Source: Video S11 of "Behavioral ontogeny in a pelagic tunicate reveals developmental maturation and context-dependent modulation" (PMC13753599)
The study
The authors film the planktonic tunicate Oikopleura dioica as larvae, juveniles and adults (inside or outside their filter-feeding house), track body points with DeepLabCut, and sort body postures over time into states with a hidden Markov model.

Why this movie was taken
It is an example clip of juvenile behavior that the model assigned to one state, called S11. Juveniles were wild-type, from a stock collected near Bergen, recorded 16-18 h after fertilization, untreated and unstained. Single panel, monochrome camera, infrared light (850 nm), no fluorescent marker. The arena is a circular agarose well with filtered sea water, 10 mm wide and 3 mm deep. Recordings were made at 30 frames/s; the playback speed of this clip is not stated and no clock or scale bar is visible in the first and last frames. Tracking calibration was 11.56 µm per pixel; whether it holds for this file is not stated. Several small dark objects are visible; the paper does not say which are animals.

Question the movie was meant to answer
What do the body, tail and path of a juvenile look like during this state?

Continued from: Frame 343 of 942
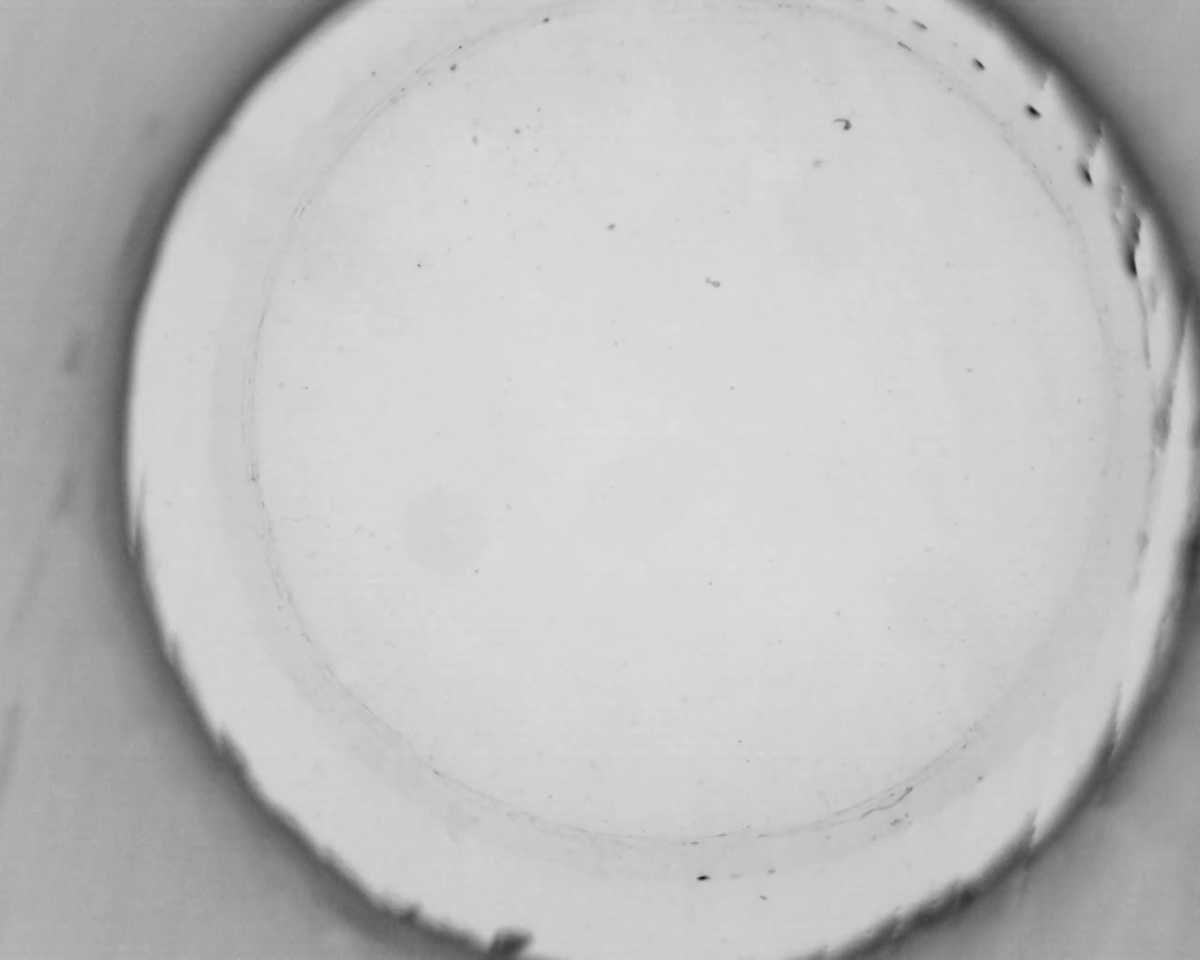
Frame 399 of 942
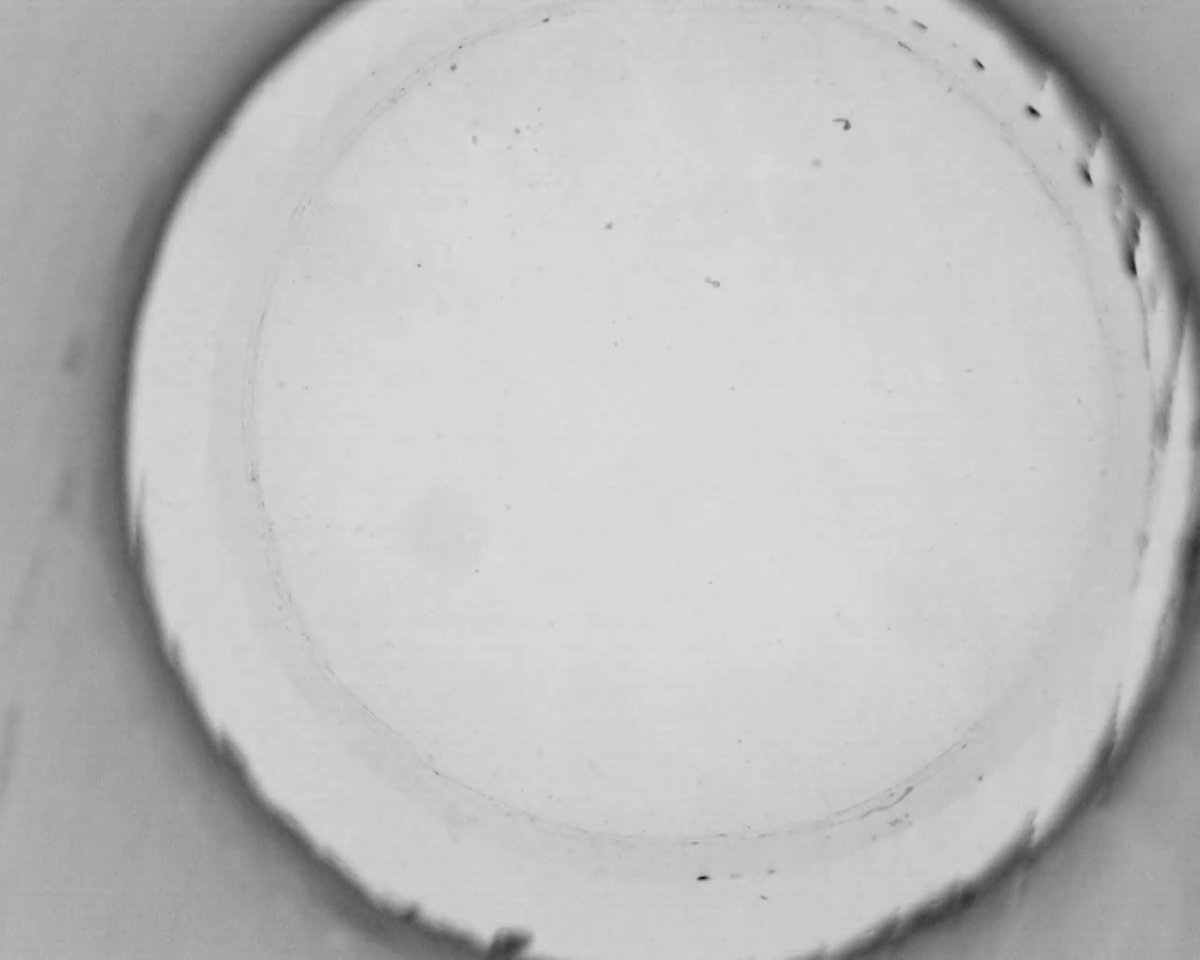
The juvenile rests without swimming or flicking its tail, to about 13.3 s if playback is at 30 frames/s. What little remained of the bend from its flick near frame 331 fades early in the interval, and the hooked body then keeps its orientation and place. The fainter elongated object nearer the centre is fixed.

The small speck in the upper middle of the well creeps about 30 µm over roughly 1.9 s, which fits weak flow or slow sinking better than tail-driven propulsion. The juvenile's tail motor neurons are probably silent between bursts. Its unchanging hook is more simply explained by a passive tail than by sustained one-sided contraction, which might be expected to waver, though that preference is a guess.

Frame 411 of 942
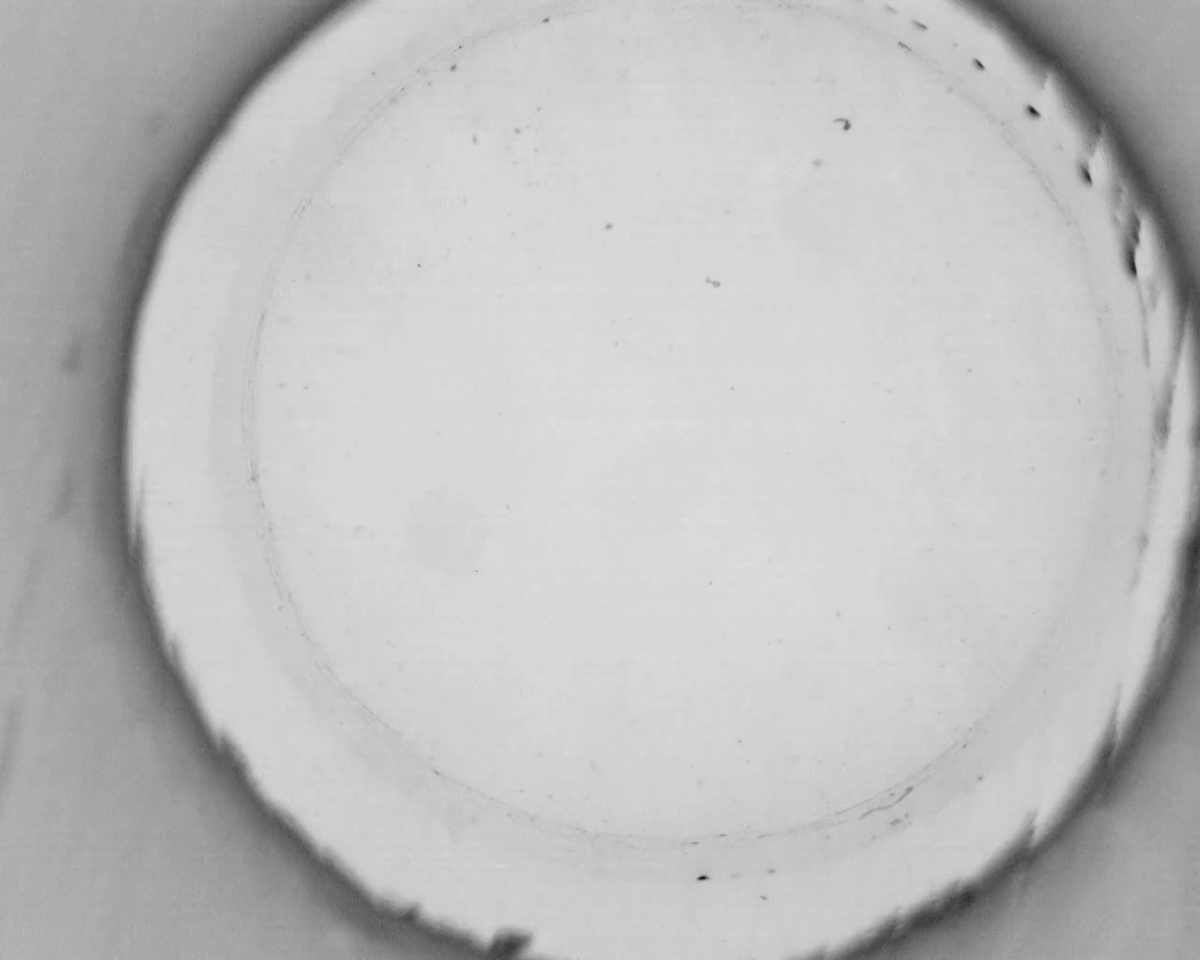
The juvenile neither swims nor flicks its tail over this short interval (about 0.4 s), which ends at about 13.7 s if playback is at 30 frames/s. The hooked body keeps its place and outline throughout, so its tail muscles are not producing even a brief contraction that can be resolved. The small speck in the upper middle of the well shows no clear movement, as expected for slow drift over so short a time.

The animal's tail motor circuit is probably silent here, between the isolated bursts seen near frames 157 and 331. The interval adds only to the picture of rest with a bent tail.

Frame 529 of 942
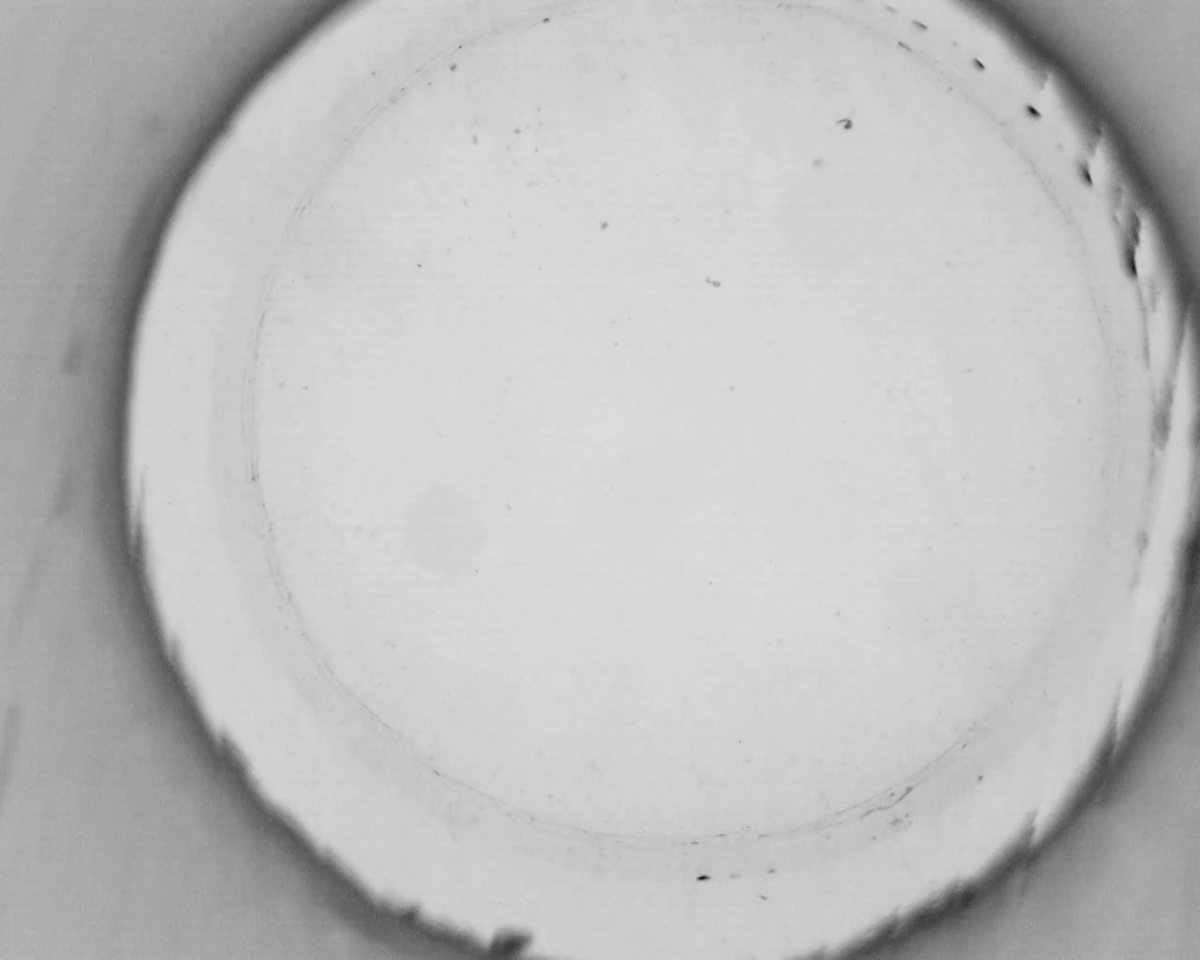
The juvenile contracts its tail twice here, and the second contraction is the strongest so far. A brief flick comes at about frame 475 (15.8 s if playback is at 30 frames/s) and is mostly undone in 0.1-0.2 s. From about frame 483 the tail then curls much tighter over roughly 0.3 s, drawing its tip in by about 70 µm. It stays tightly curled until about frame 503 and then starts to open, so by frame 529 about half of the shortening has gone.

A fast bend followed by a hold and slow opening points to a longer burst of contraction in the muscle on one side, with tone that wanes gradually. Earlier flicks were mostly undone in a fraction of a second, so the tail can open quickly, and the slow opening is probably not just viscous drag. The trunk shifts by only about 20 µm, and no alternating beat follows. In water, one bend made and unmade at this small size should give little net thrust, whatever its speed. The small speck in the upper middle of the well creeps about 50 µm.

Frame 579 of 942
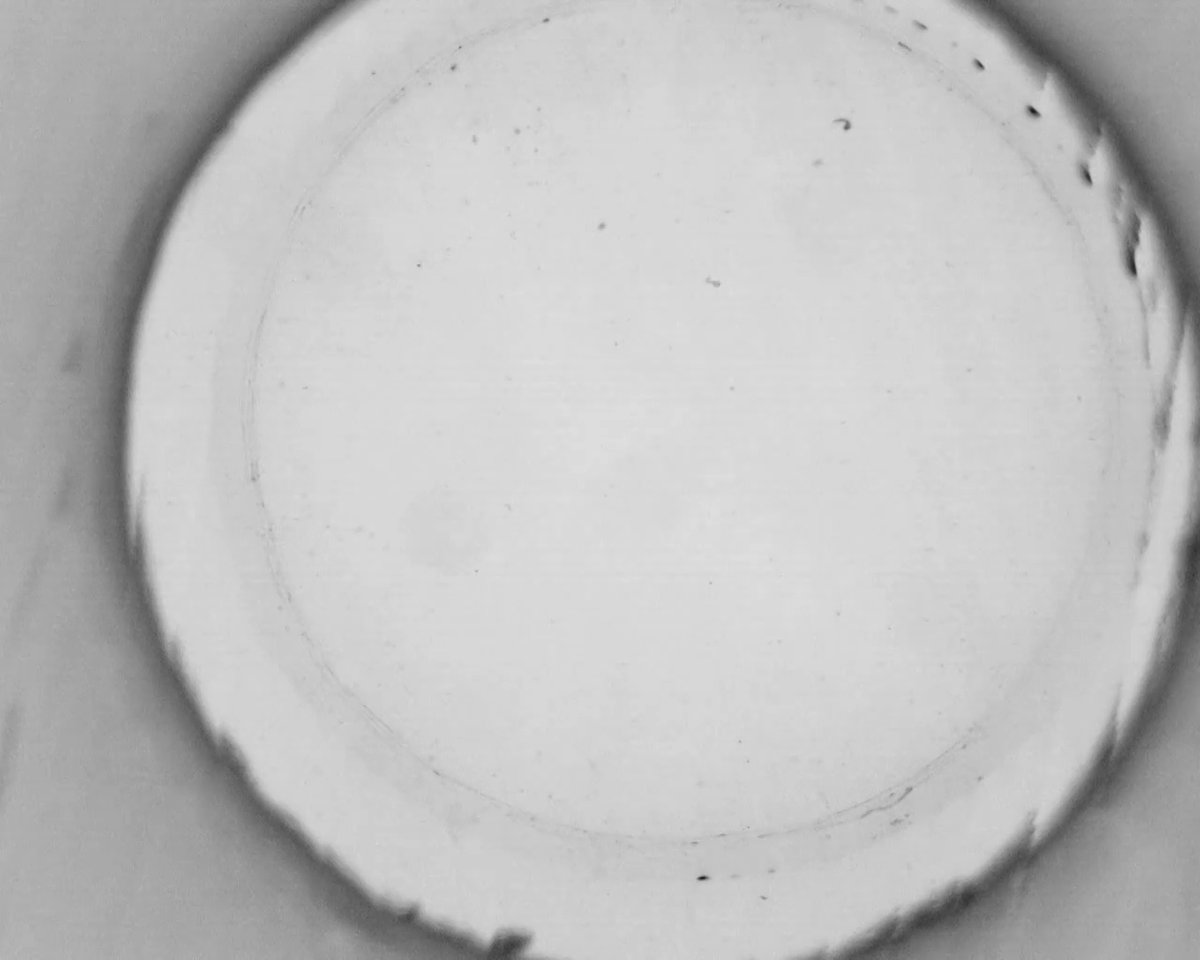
The juvenile's tail goes on opening from its strong curl and is back to the resting hook by about frame 570 (19 s if playback is at 30 frames/s). The tip moves out by only about 20 µm in this interval, slowly and without overshoot, while the trunk returns to its earlier place. The whole recovery from the tight curl has taken 2-3 s, against about 0.3 s for the curl itself.

This is how a tail should behave as one-sided muscle tone fades and the springy notochord restores its shape. A contraction on the other side would probably have opened it faster. There is no swimming or tail beat. The small speck in the upper middle of the well creeps about 30 µm, and the fainter elongated object stays put.

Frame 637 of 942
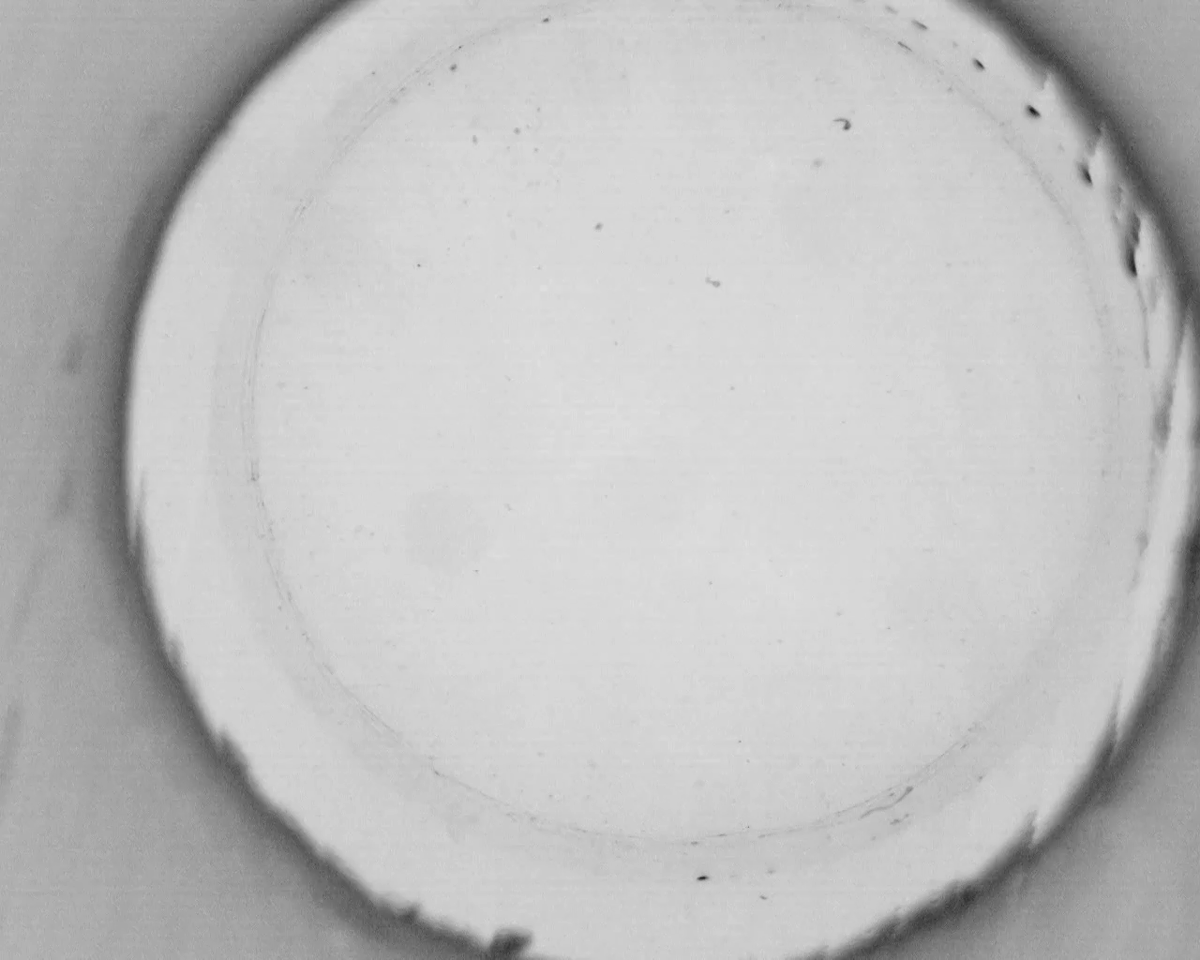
The juvenile flicks its tail again at about frame 585 (19.5 s if playback is at 30 frames/s), just after it recovered from the strong curl. The tip is drawn in by about 35 µm within 0.07 s, the sharp part of the bend is gone a moment later, and the remainder fades over about a second. Fixed objects in the well stay still at that moment, and the animal does not travel.

The bend is in the same direction as the earlier flicks. The motor neurons of that side have therefore probably fired another isolated burst, without recruiting the opposite side into a swimming rhythm. By the end of the interval the tail is back in its resting hook. The small speck in the upper middle of the well creeps about 35-40 µm over about 1.9 s, probably carried by weak flow.

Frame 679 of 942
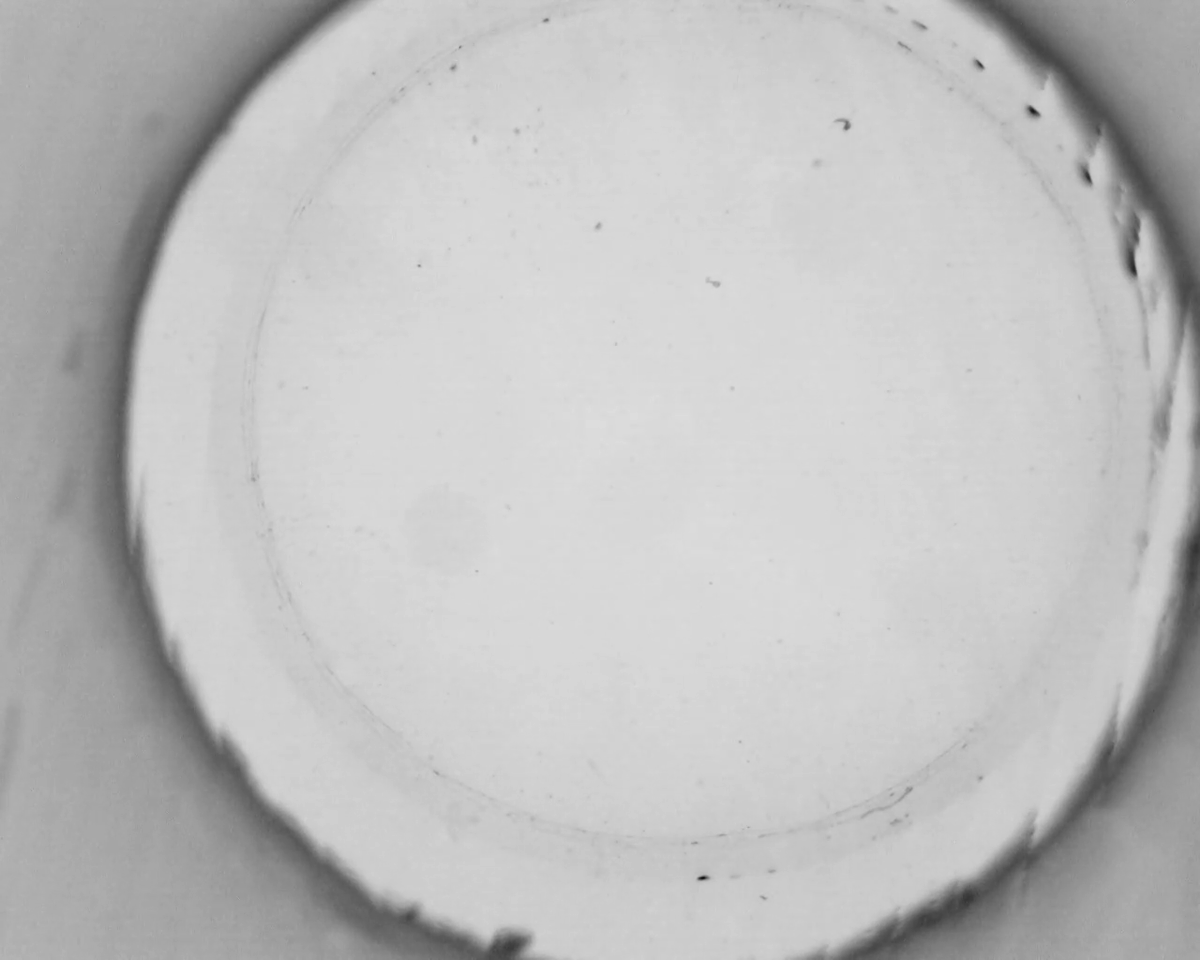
The juvenile rests in its hooked posture over this interval (about 1.4 s, to about 22.6 s if playback is at 30 frames/s), with no flick, tail beat or travel. Its recovery from the flick near frame 585 is complete, and the tail opens no further, so the hook is again the set to which it relaxes.

Its tail motor neurons are probably silent and the curl passive, although weak steady muscle tone on one side would look the same. The small speck in the upper middle of the well moves by no more than about 10 µm, and the fainter elongated object is fixed.

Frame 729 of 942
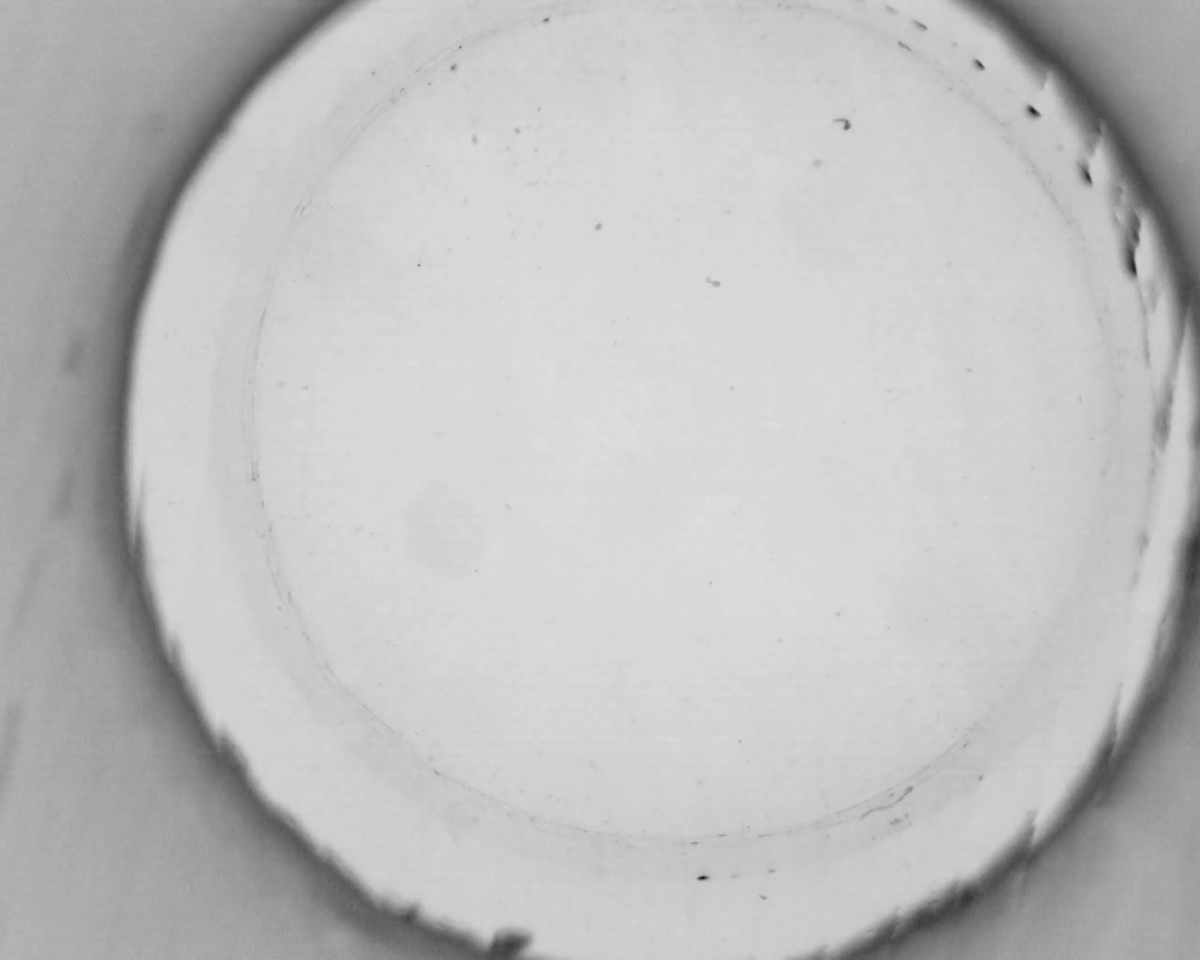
The juvenile keeps its hooked tail and its place over this interval (about 1.7 s, to about 24.3 s if playback is at 30 frames/s), with no flick, beat or swimming. Almost 5 s have passed since its last flick near frame 585, so the isolated contractions come at irregular intervals and not as a slow rhythm. The fainter elongated object is fixed, and the small speck in the upper middle of the well shows no net drift, so weak flow seems to have slackened.

The animal's swimming circuit is probably silent and its curl most simply passive.

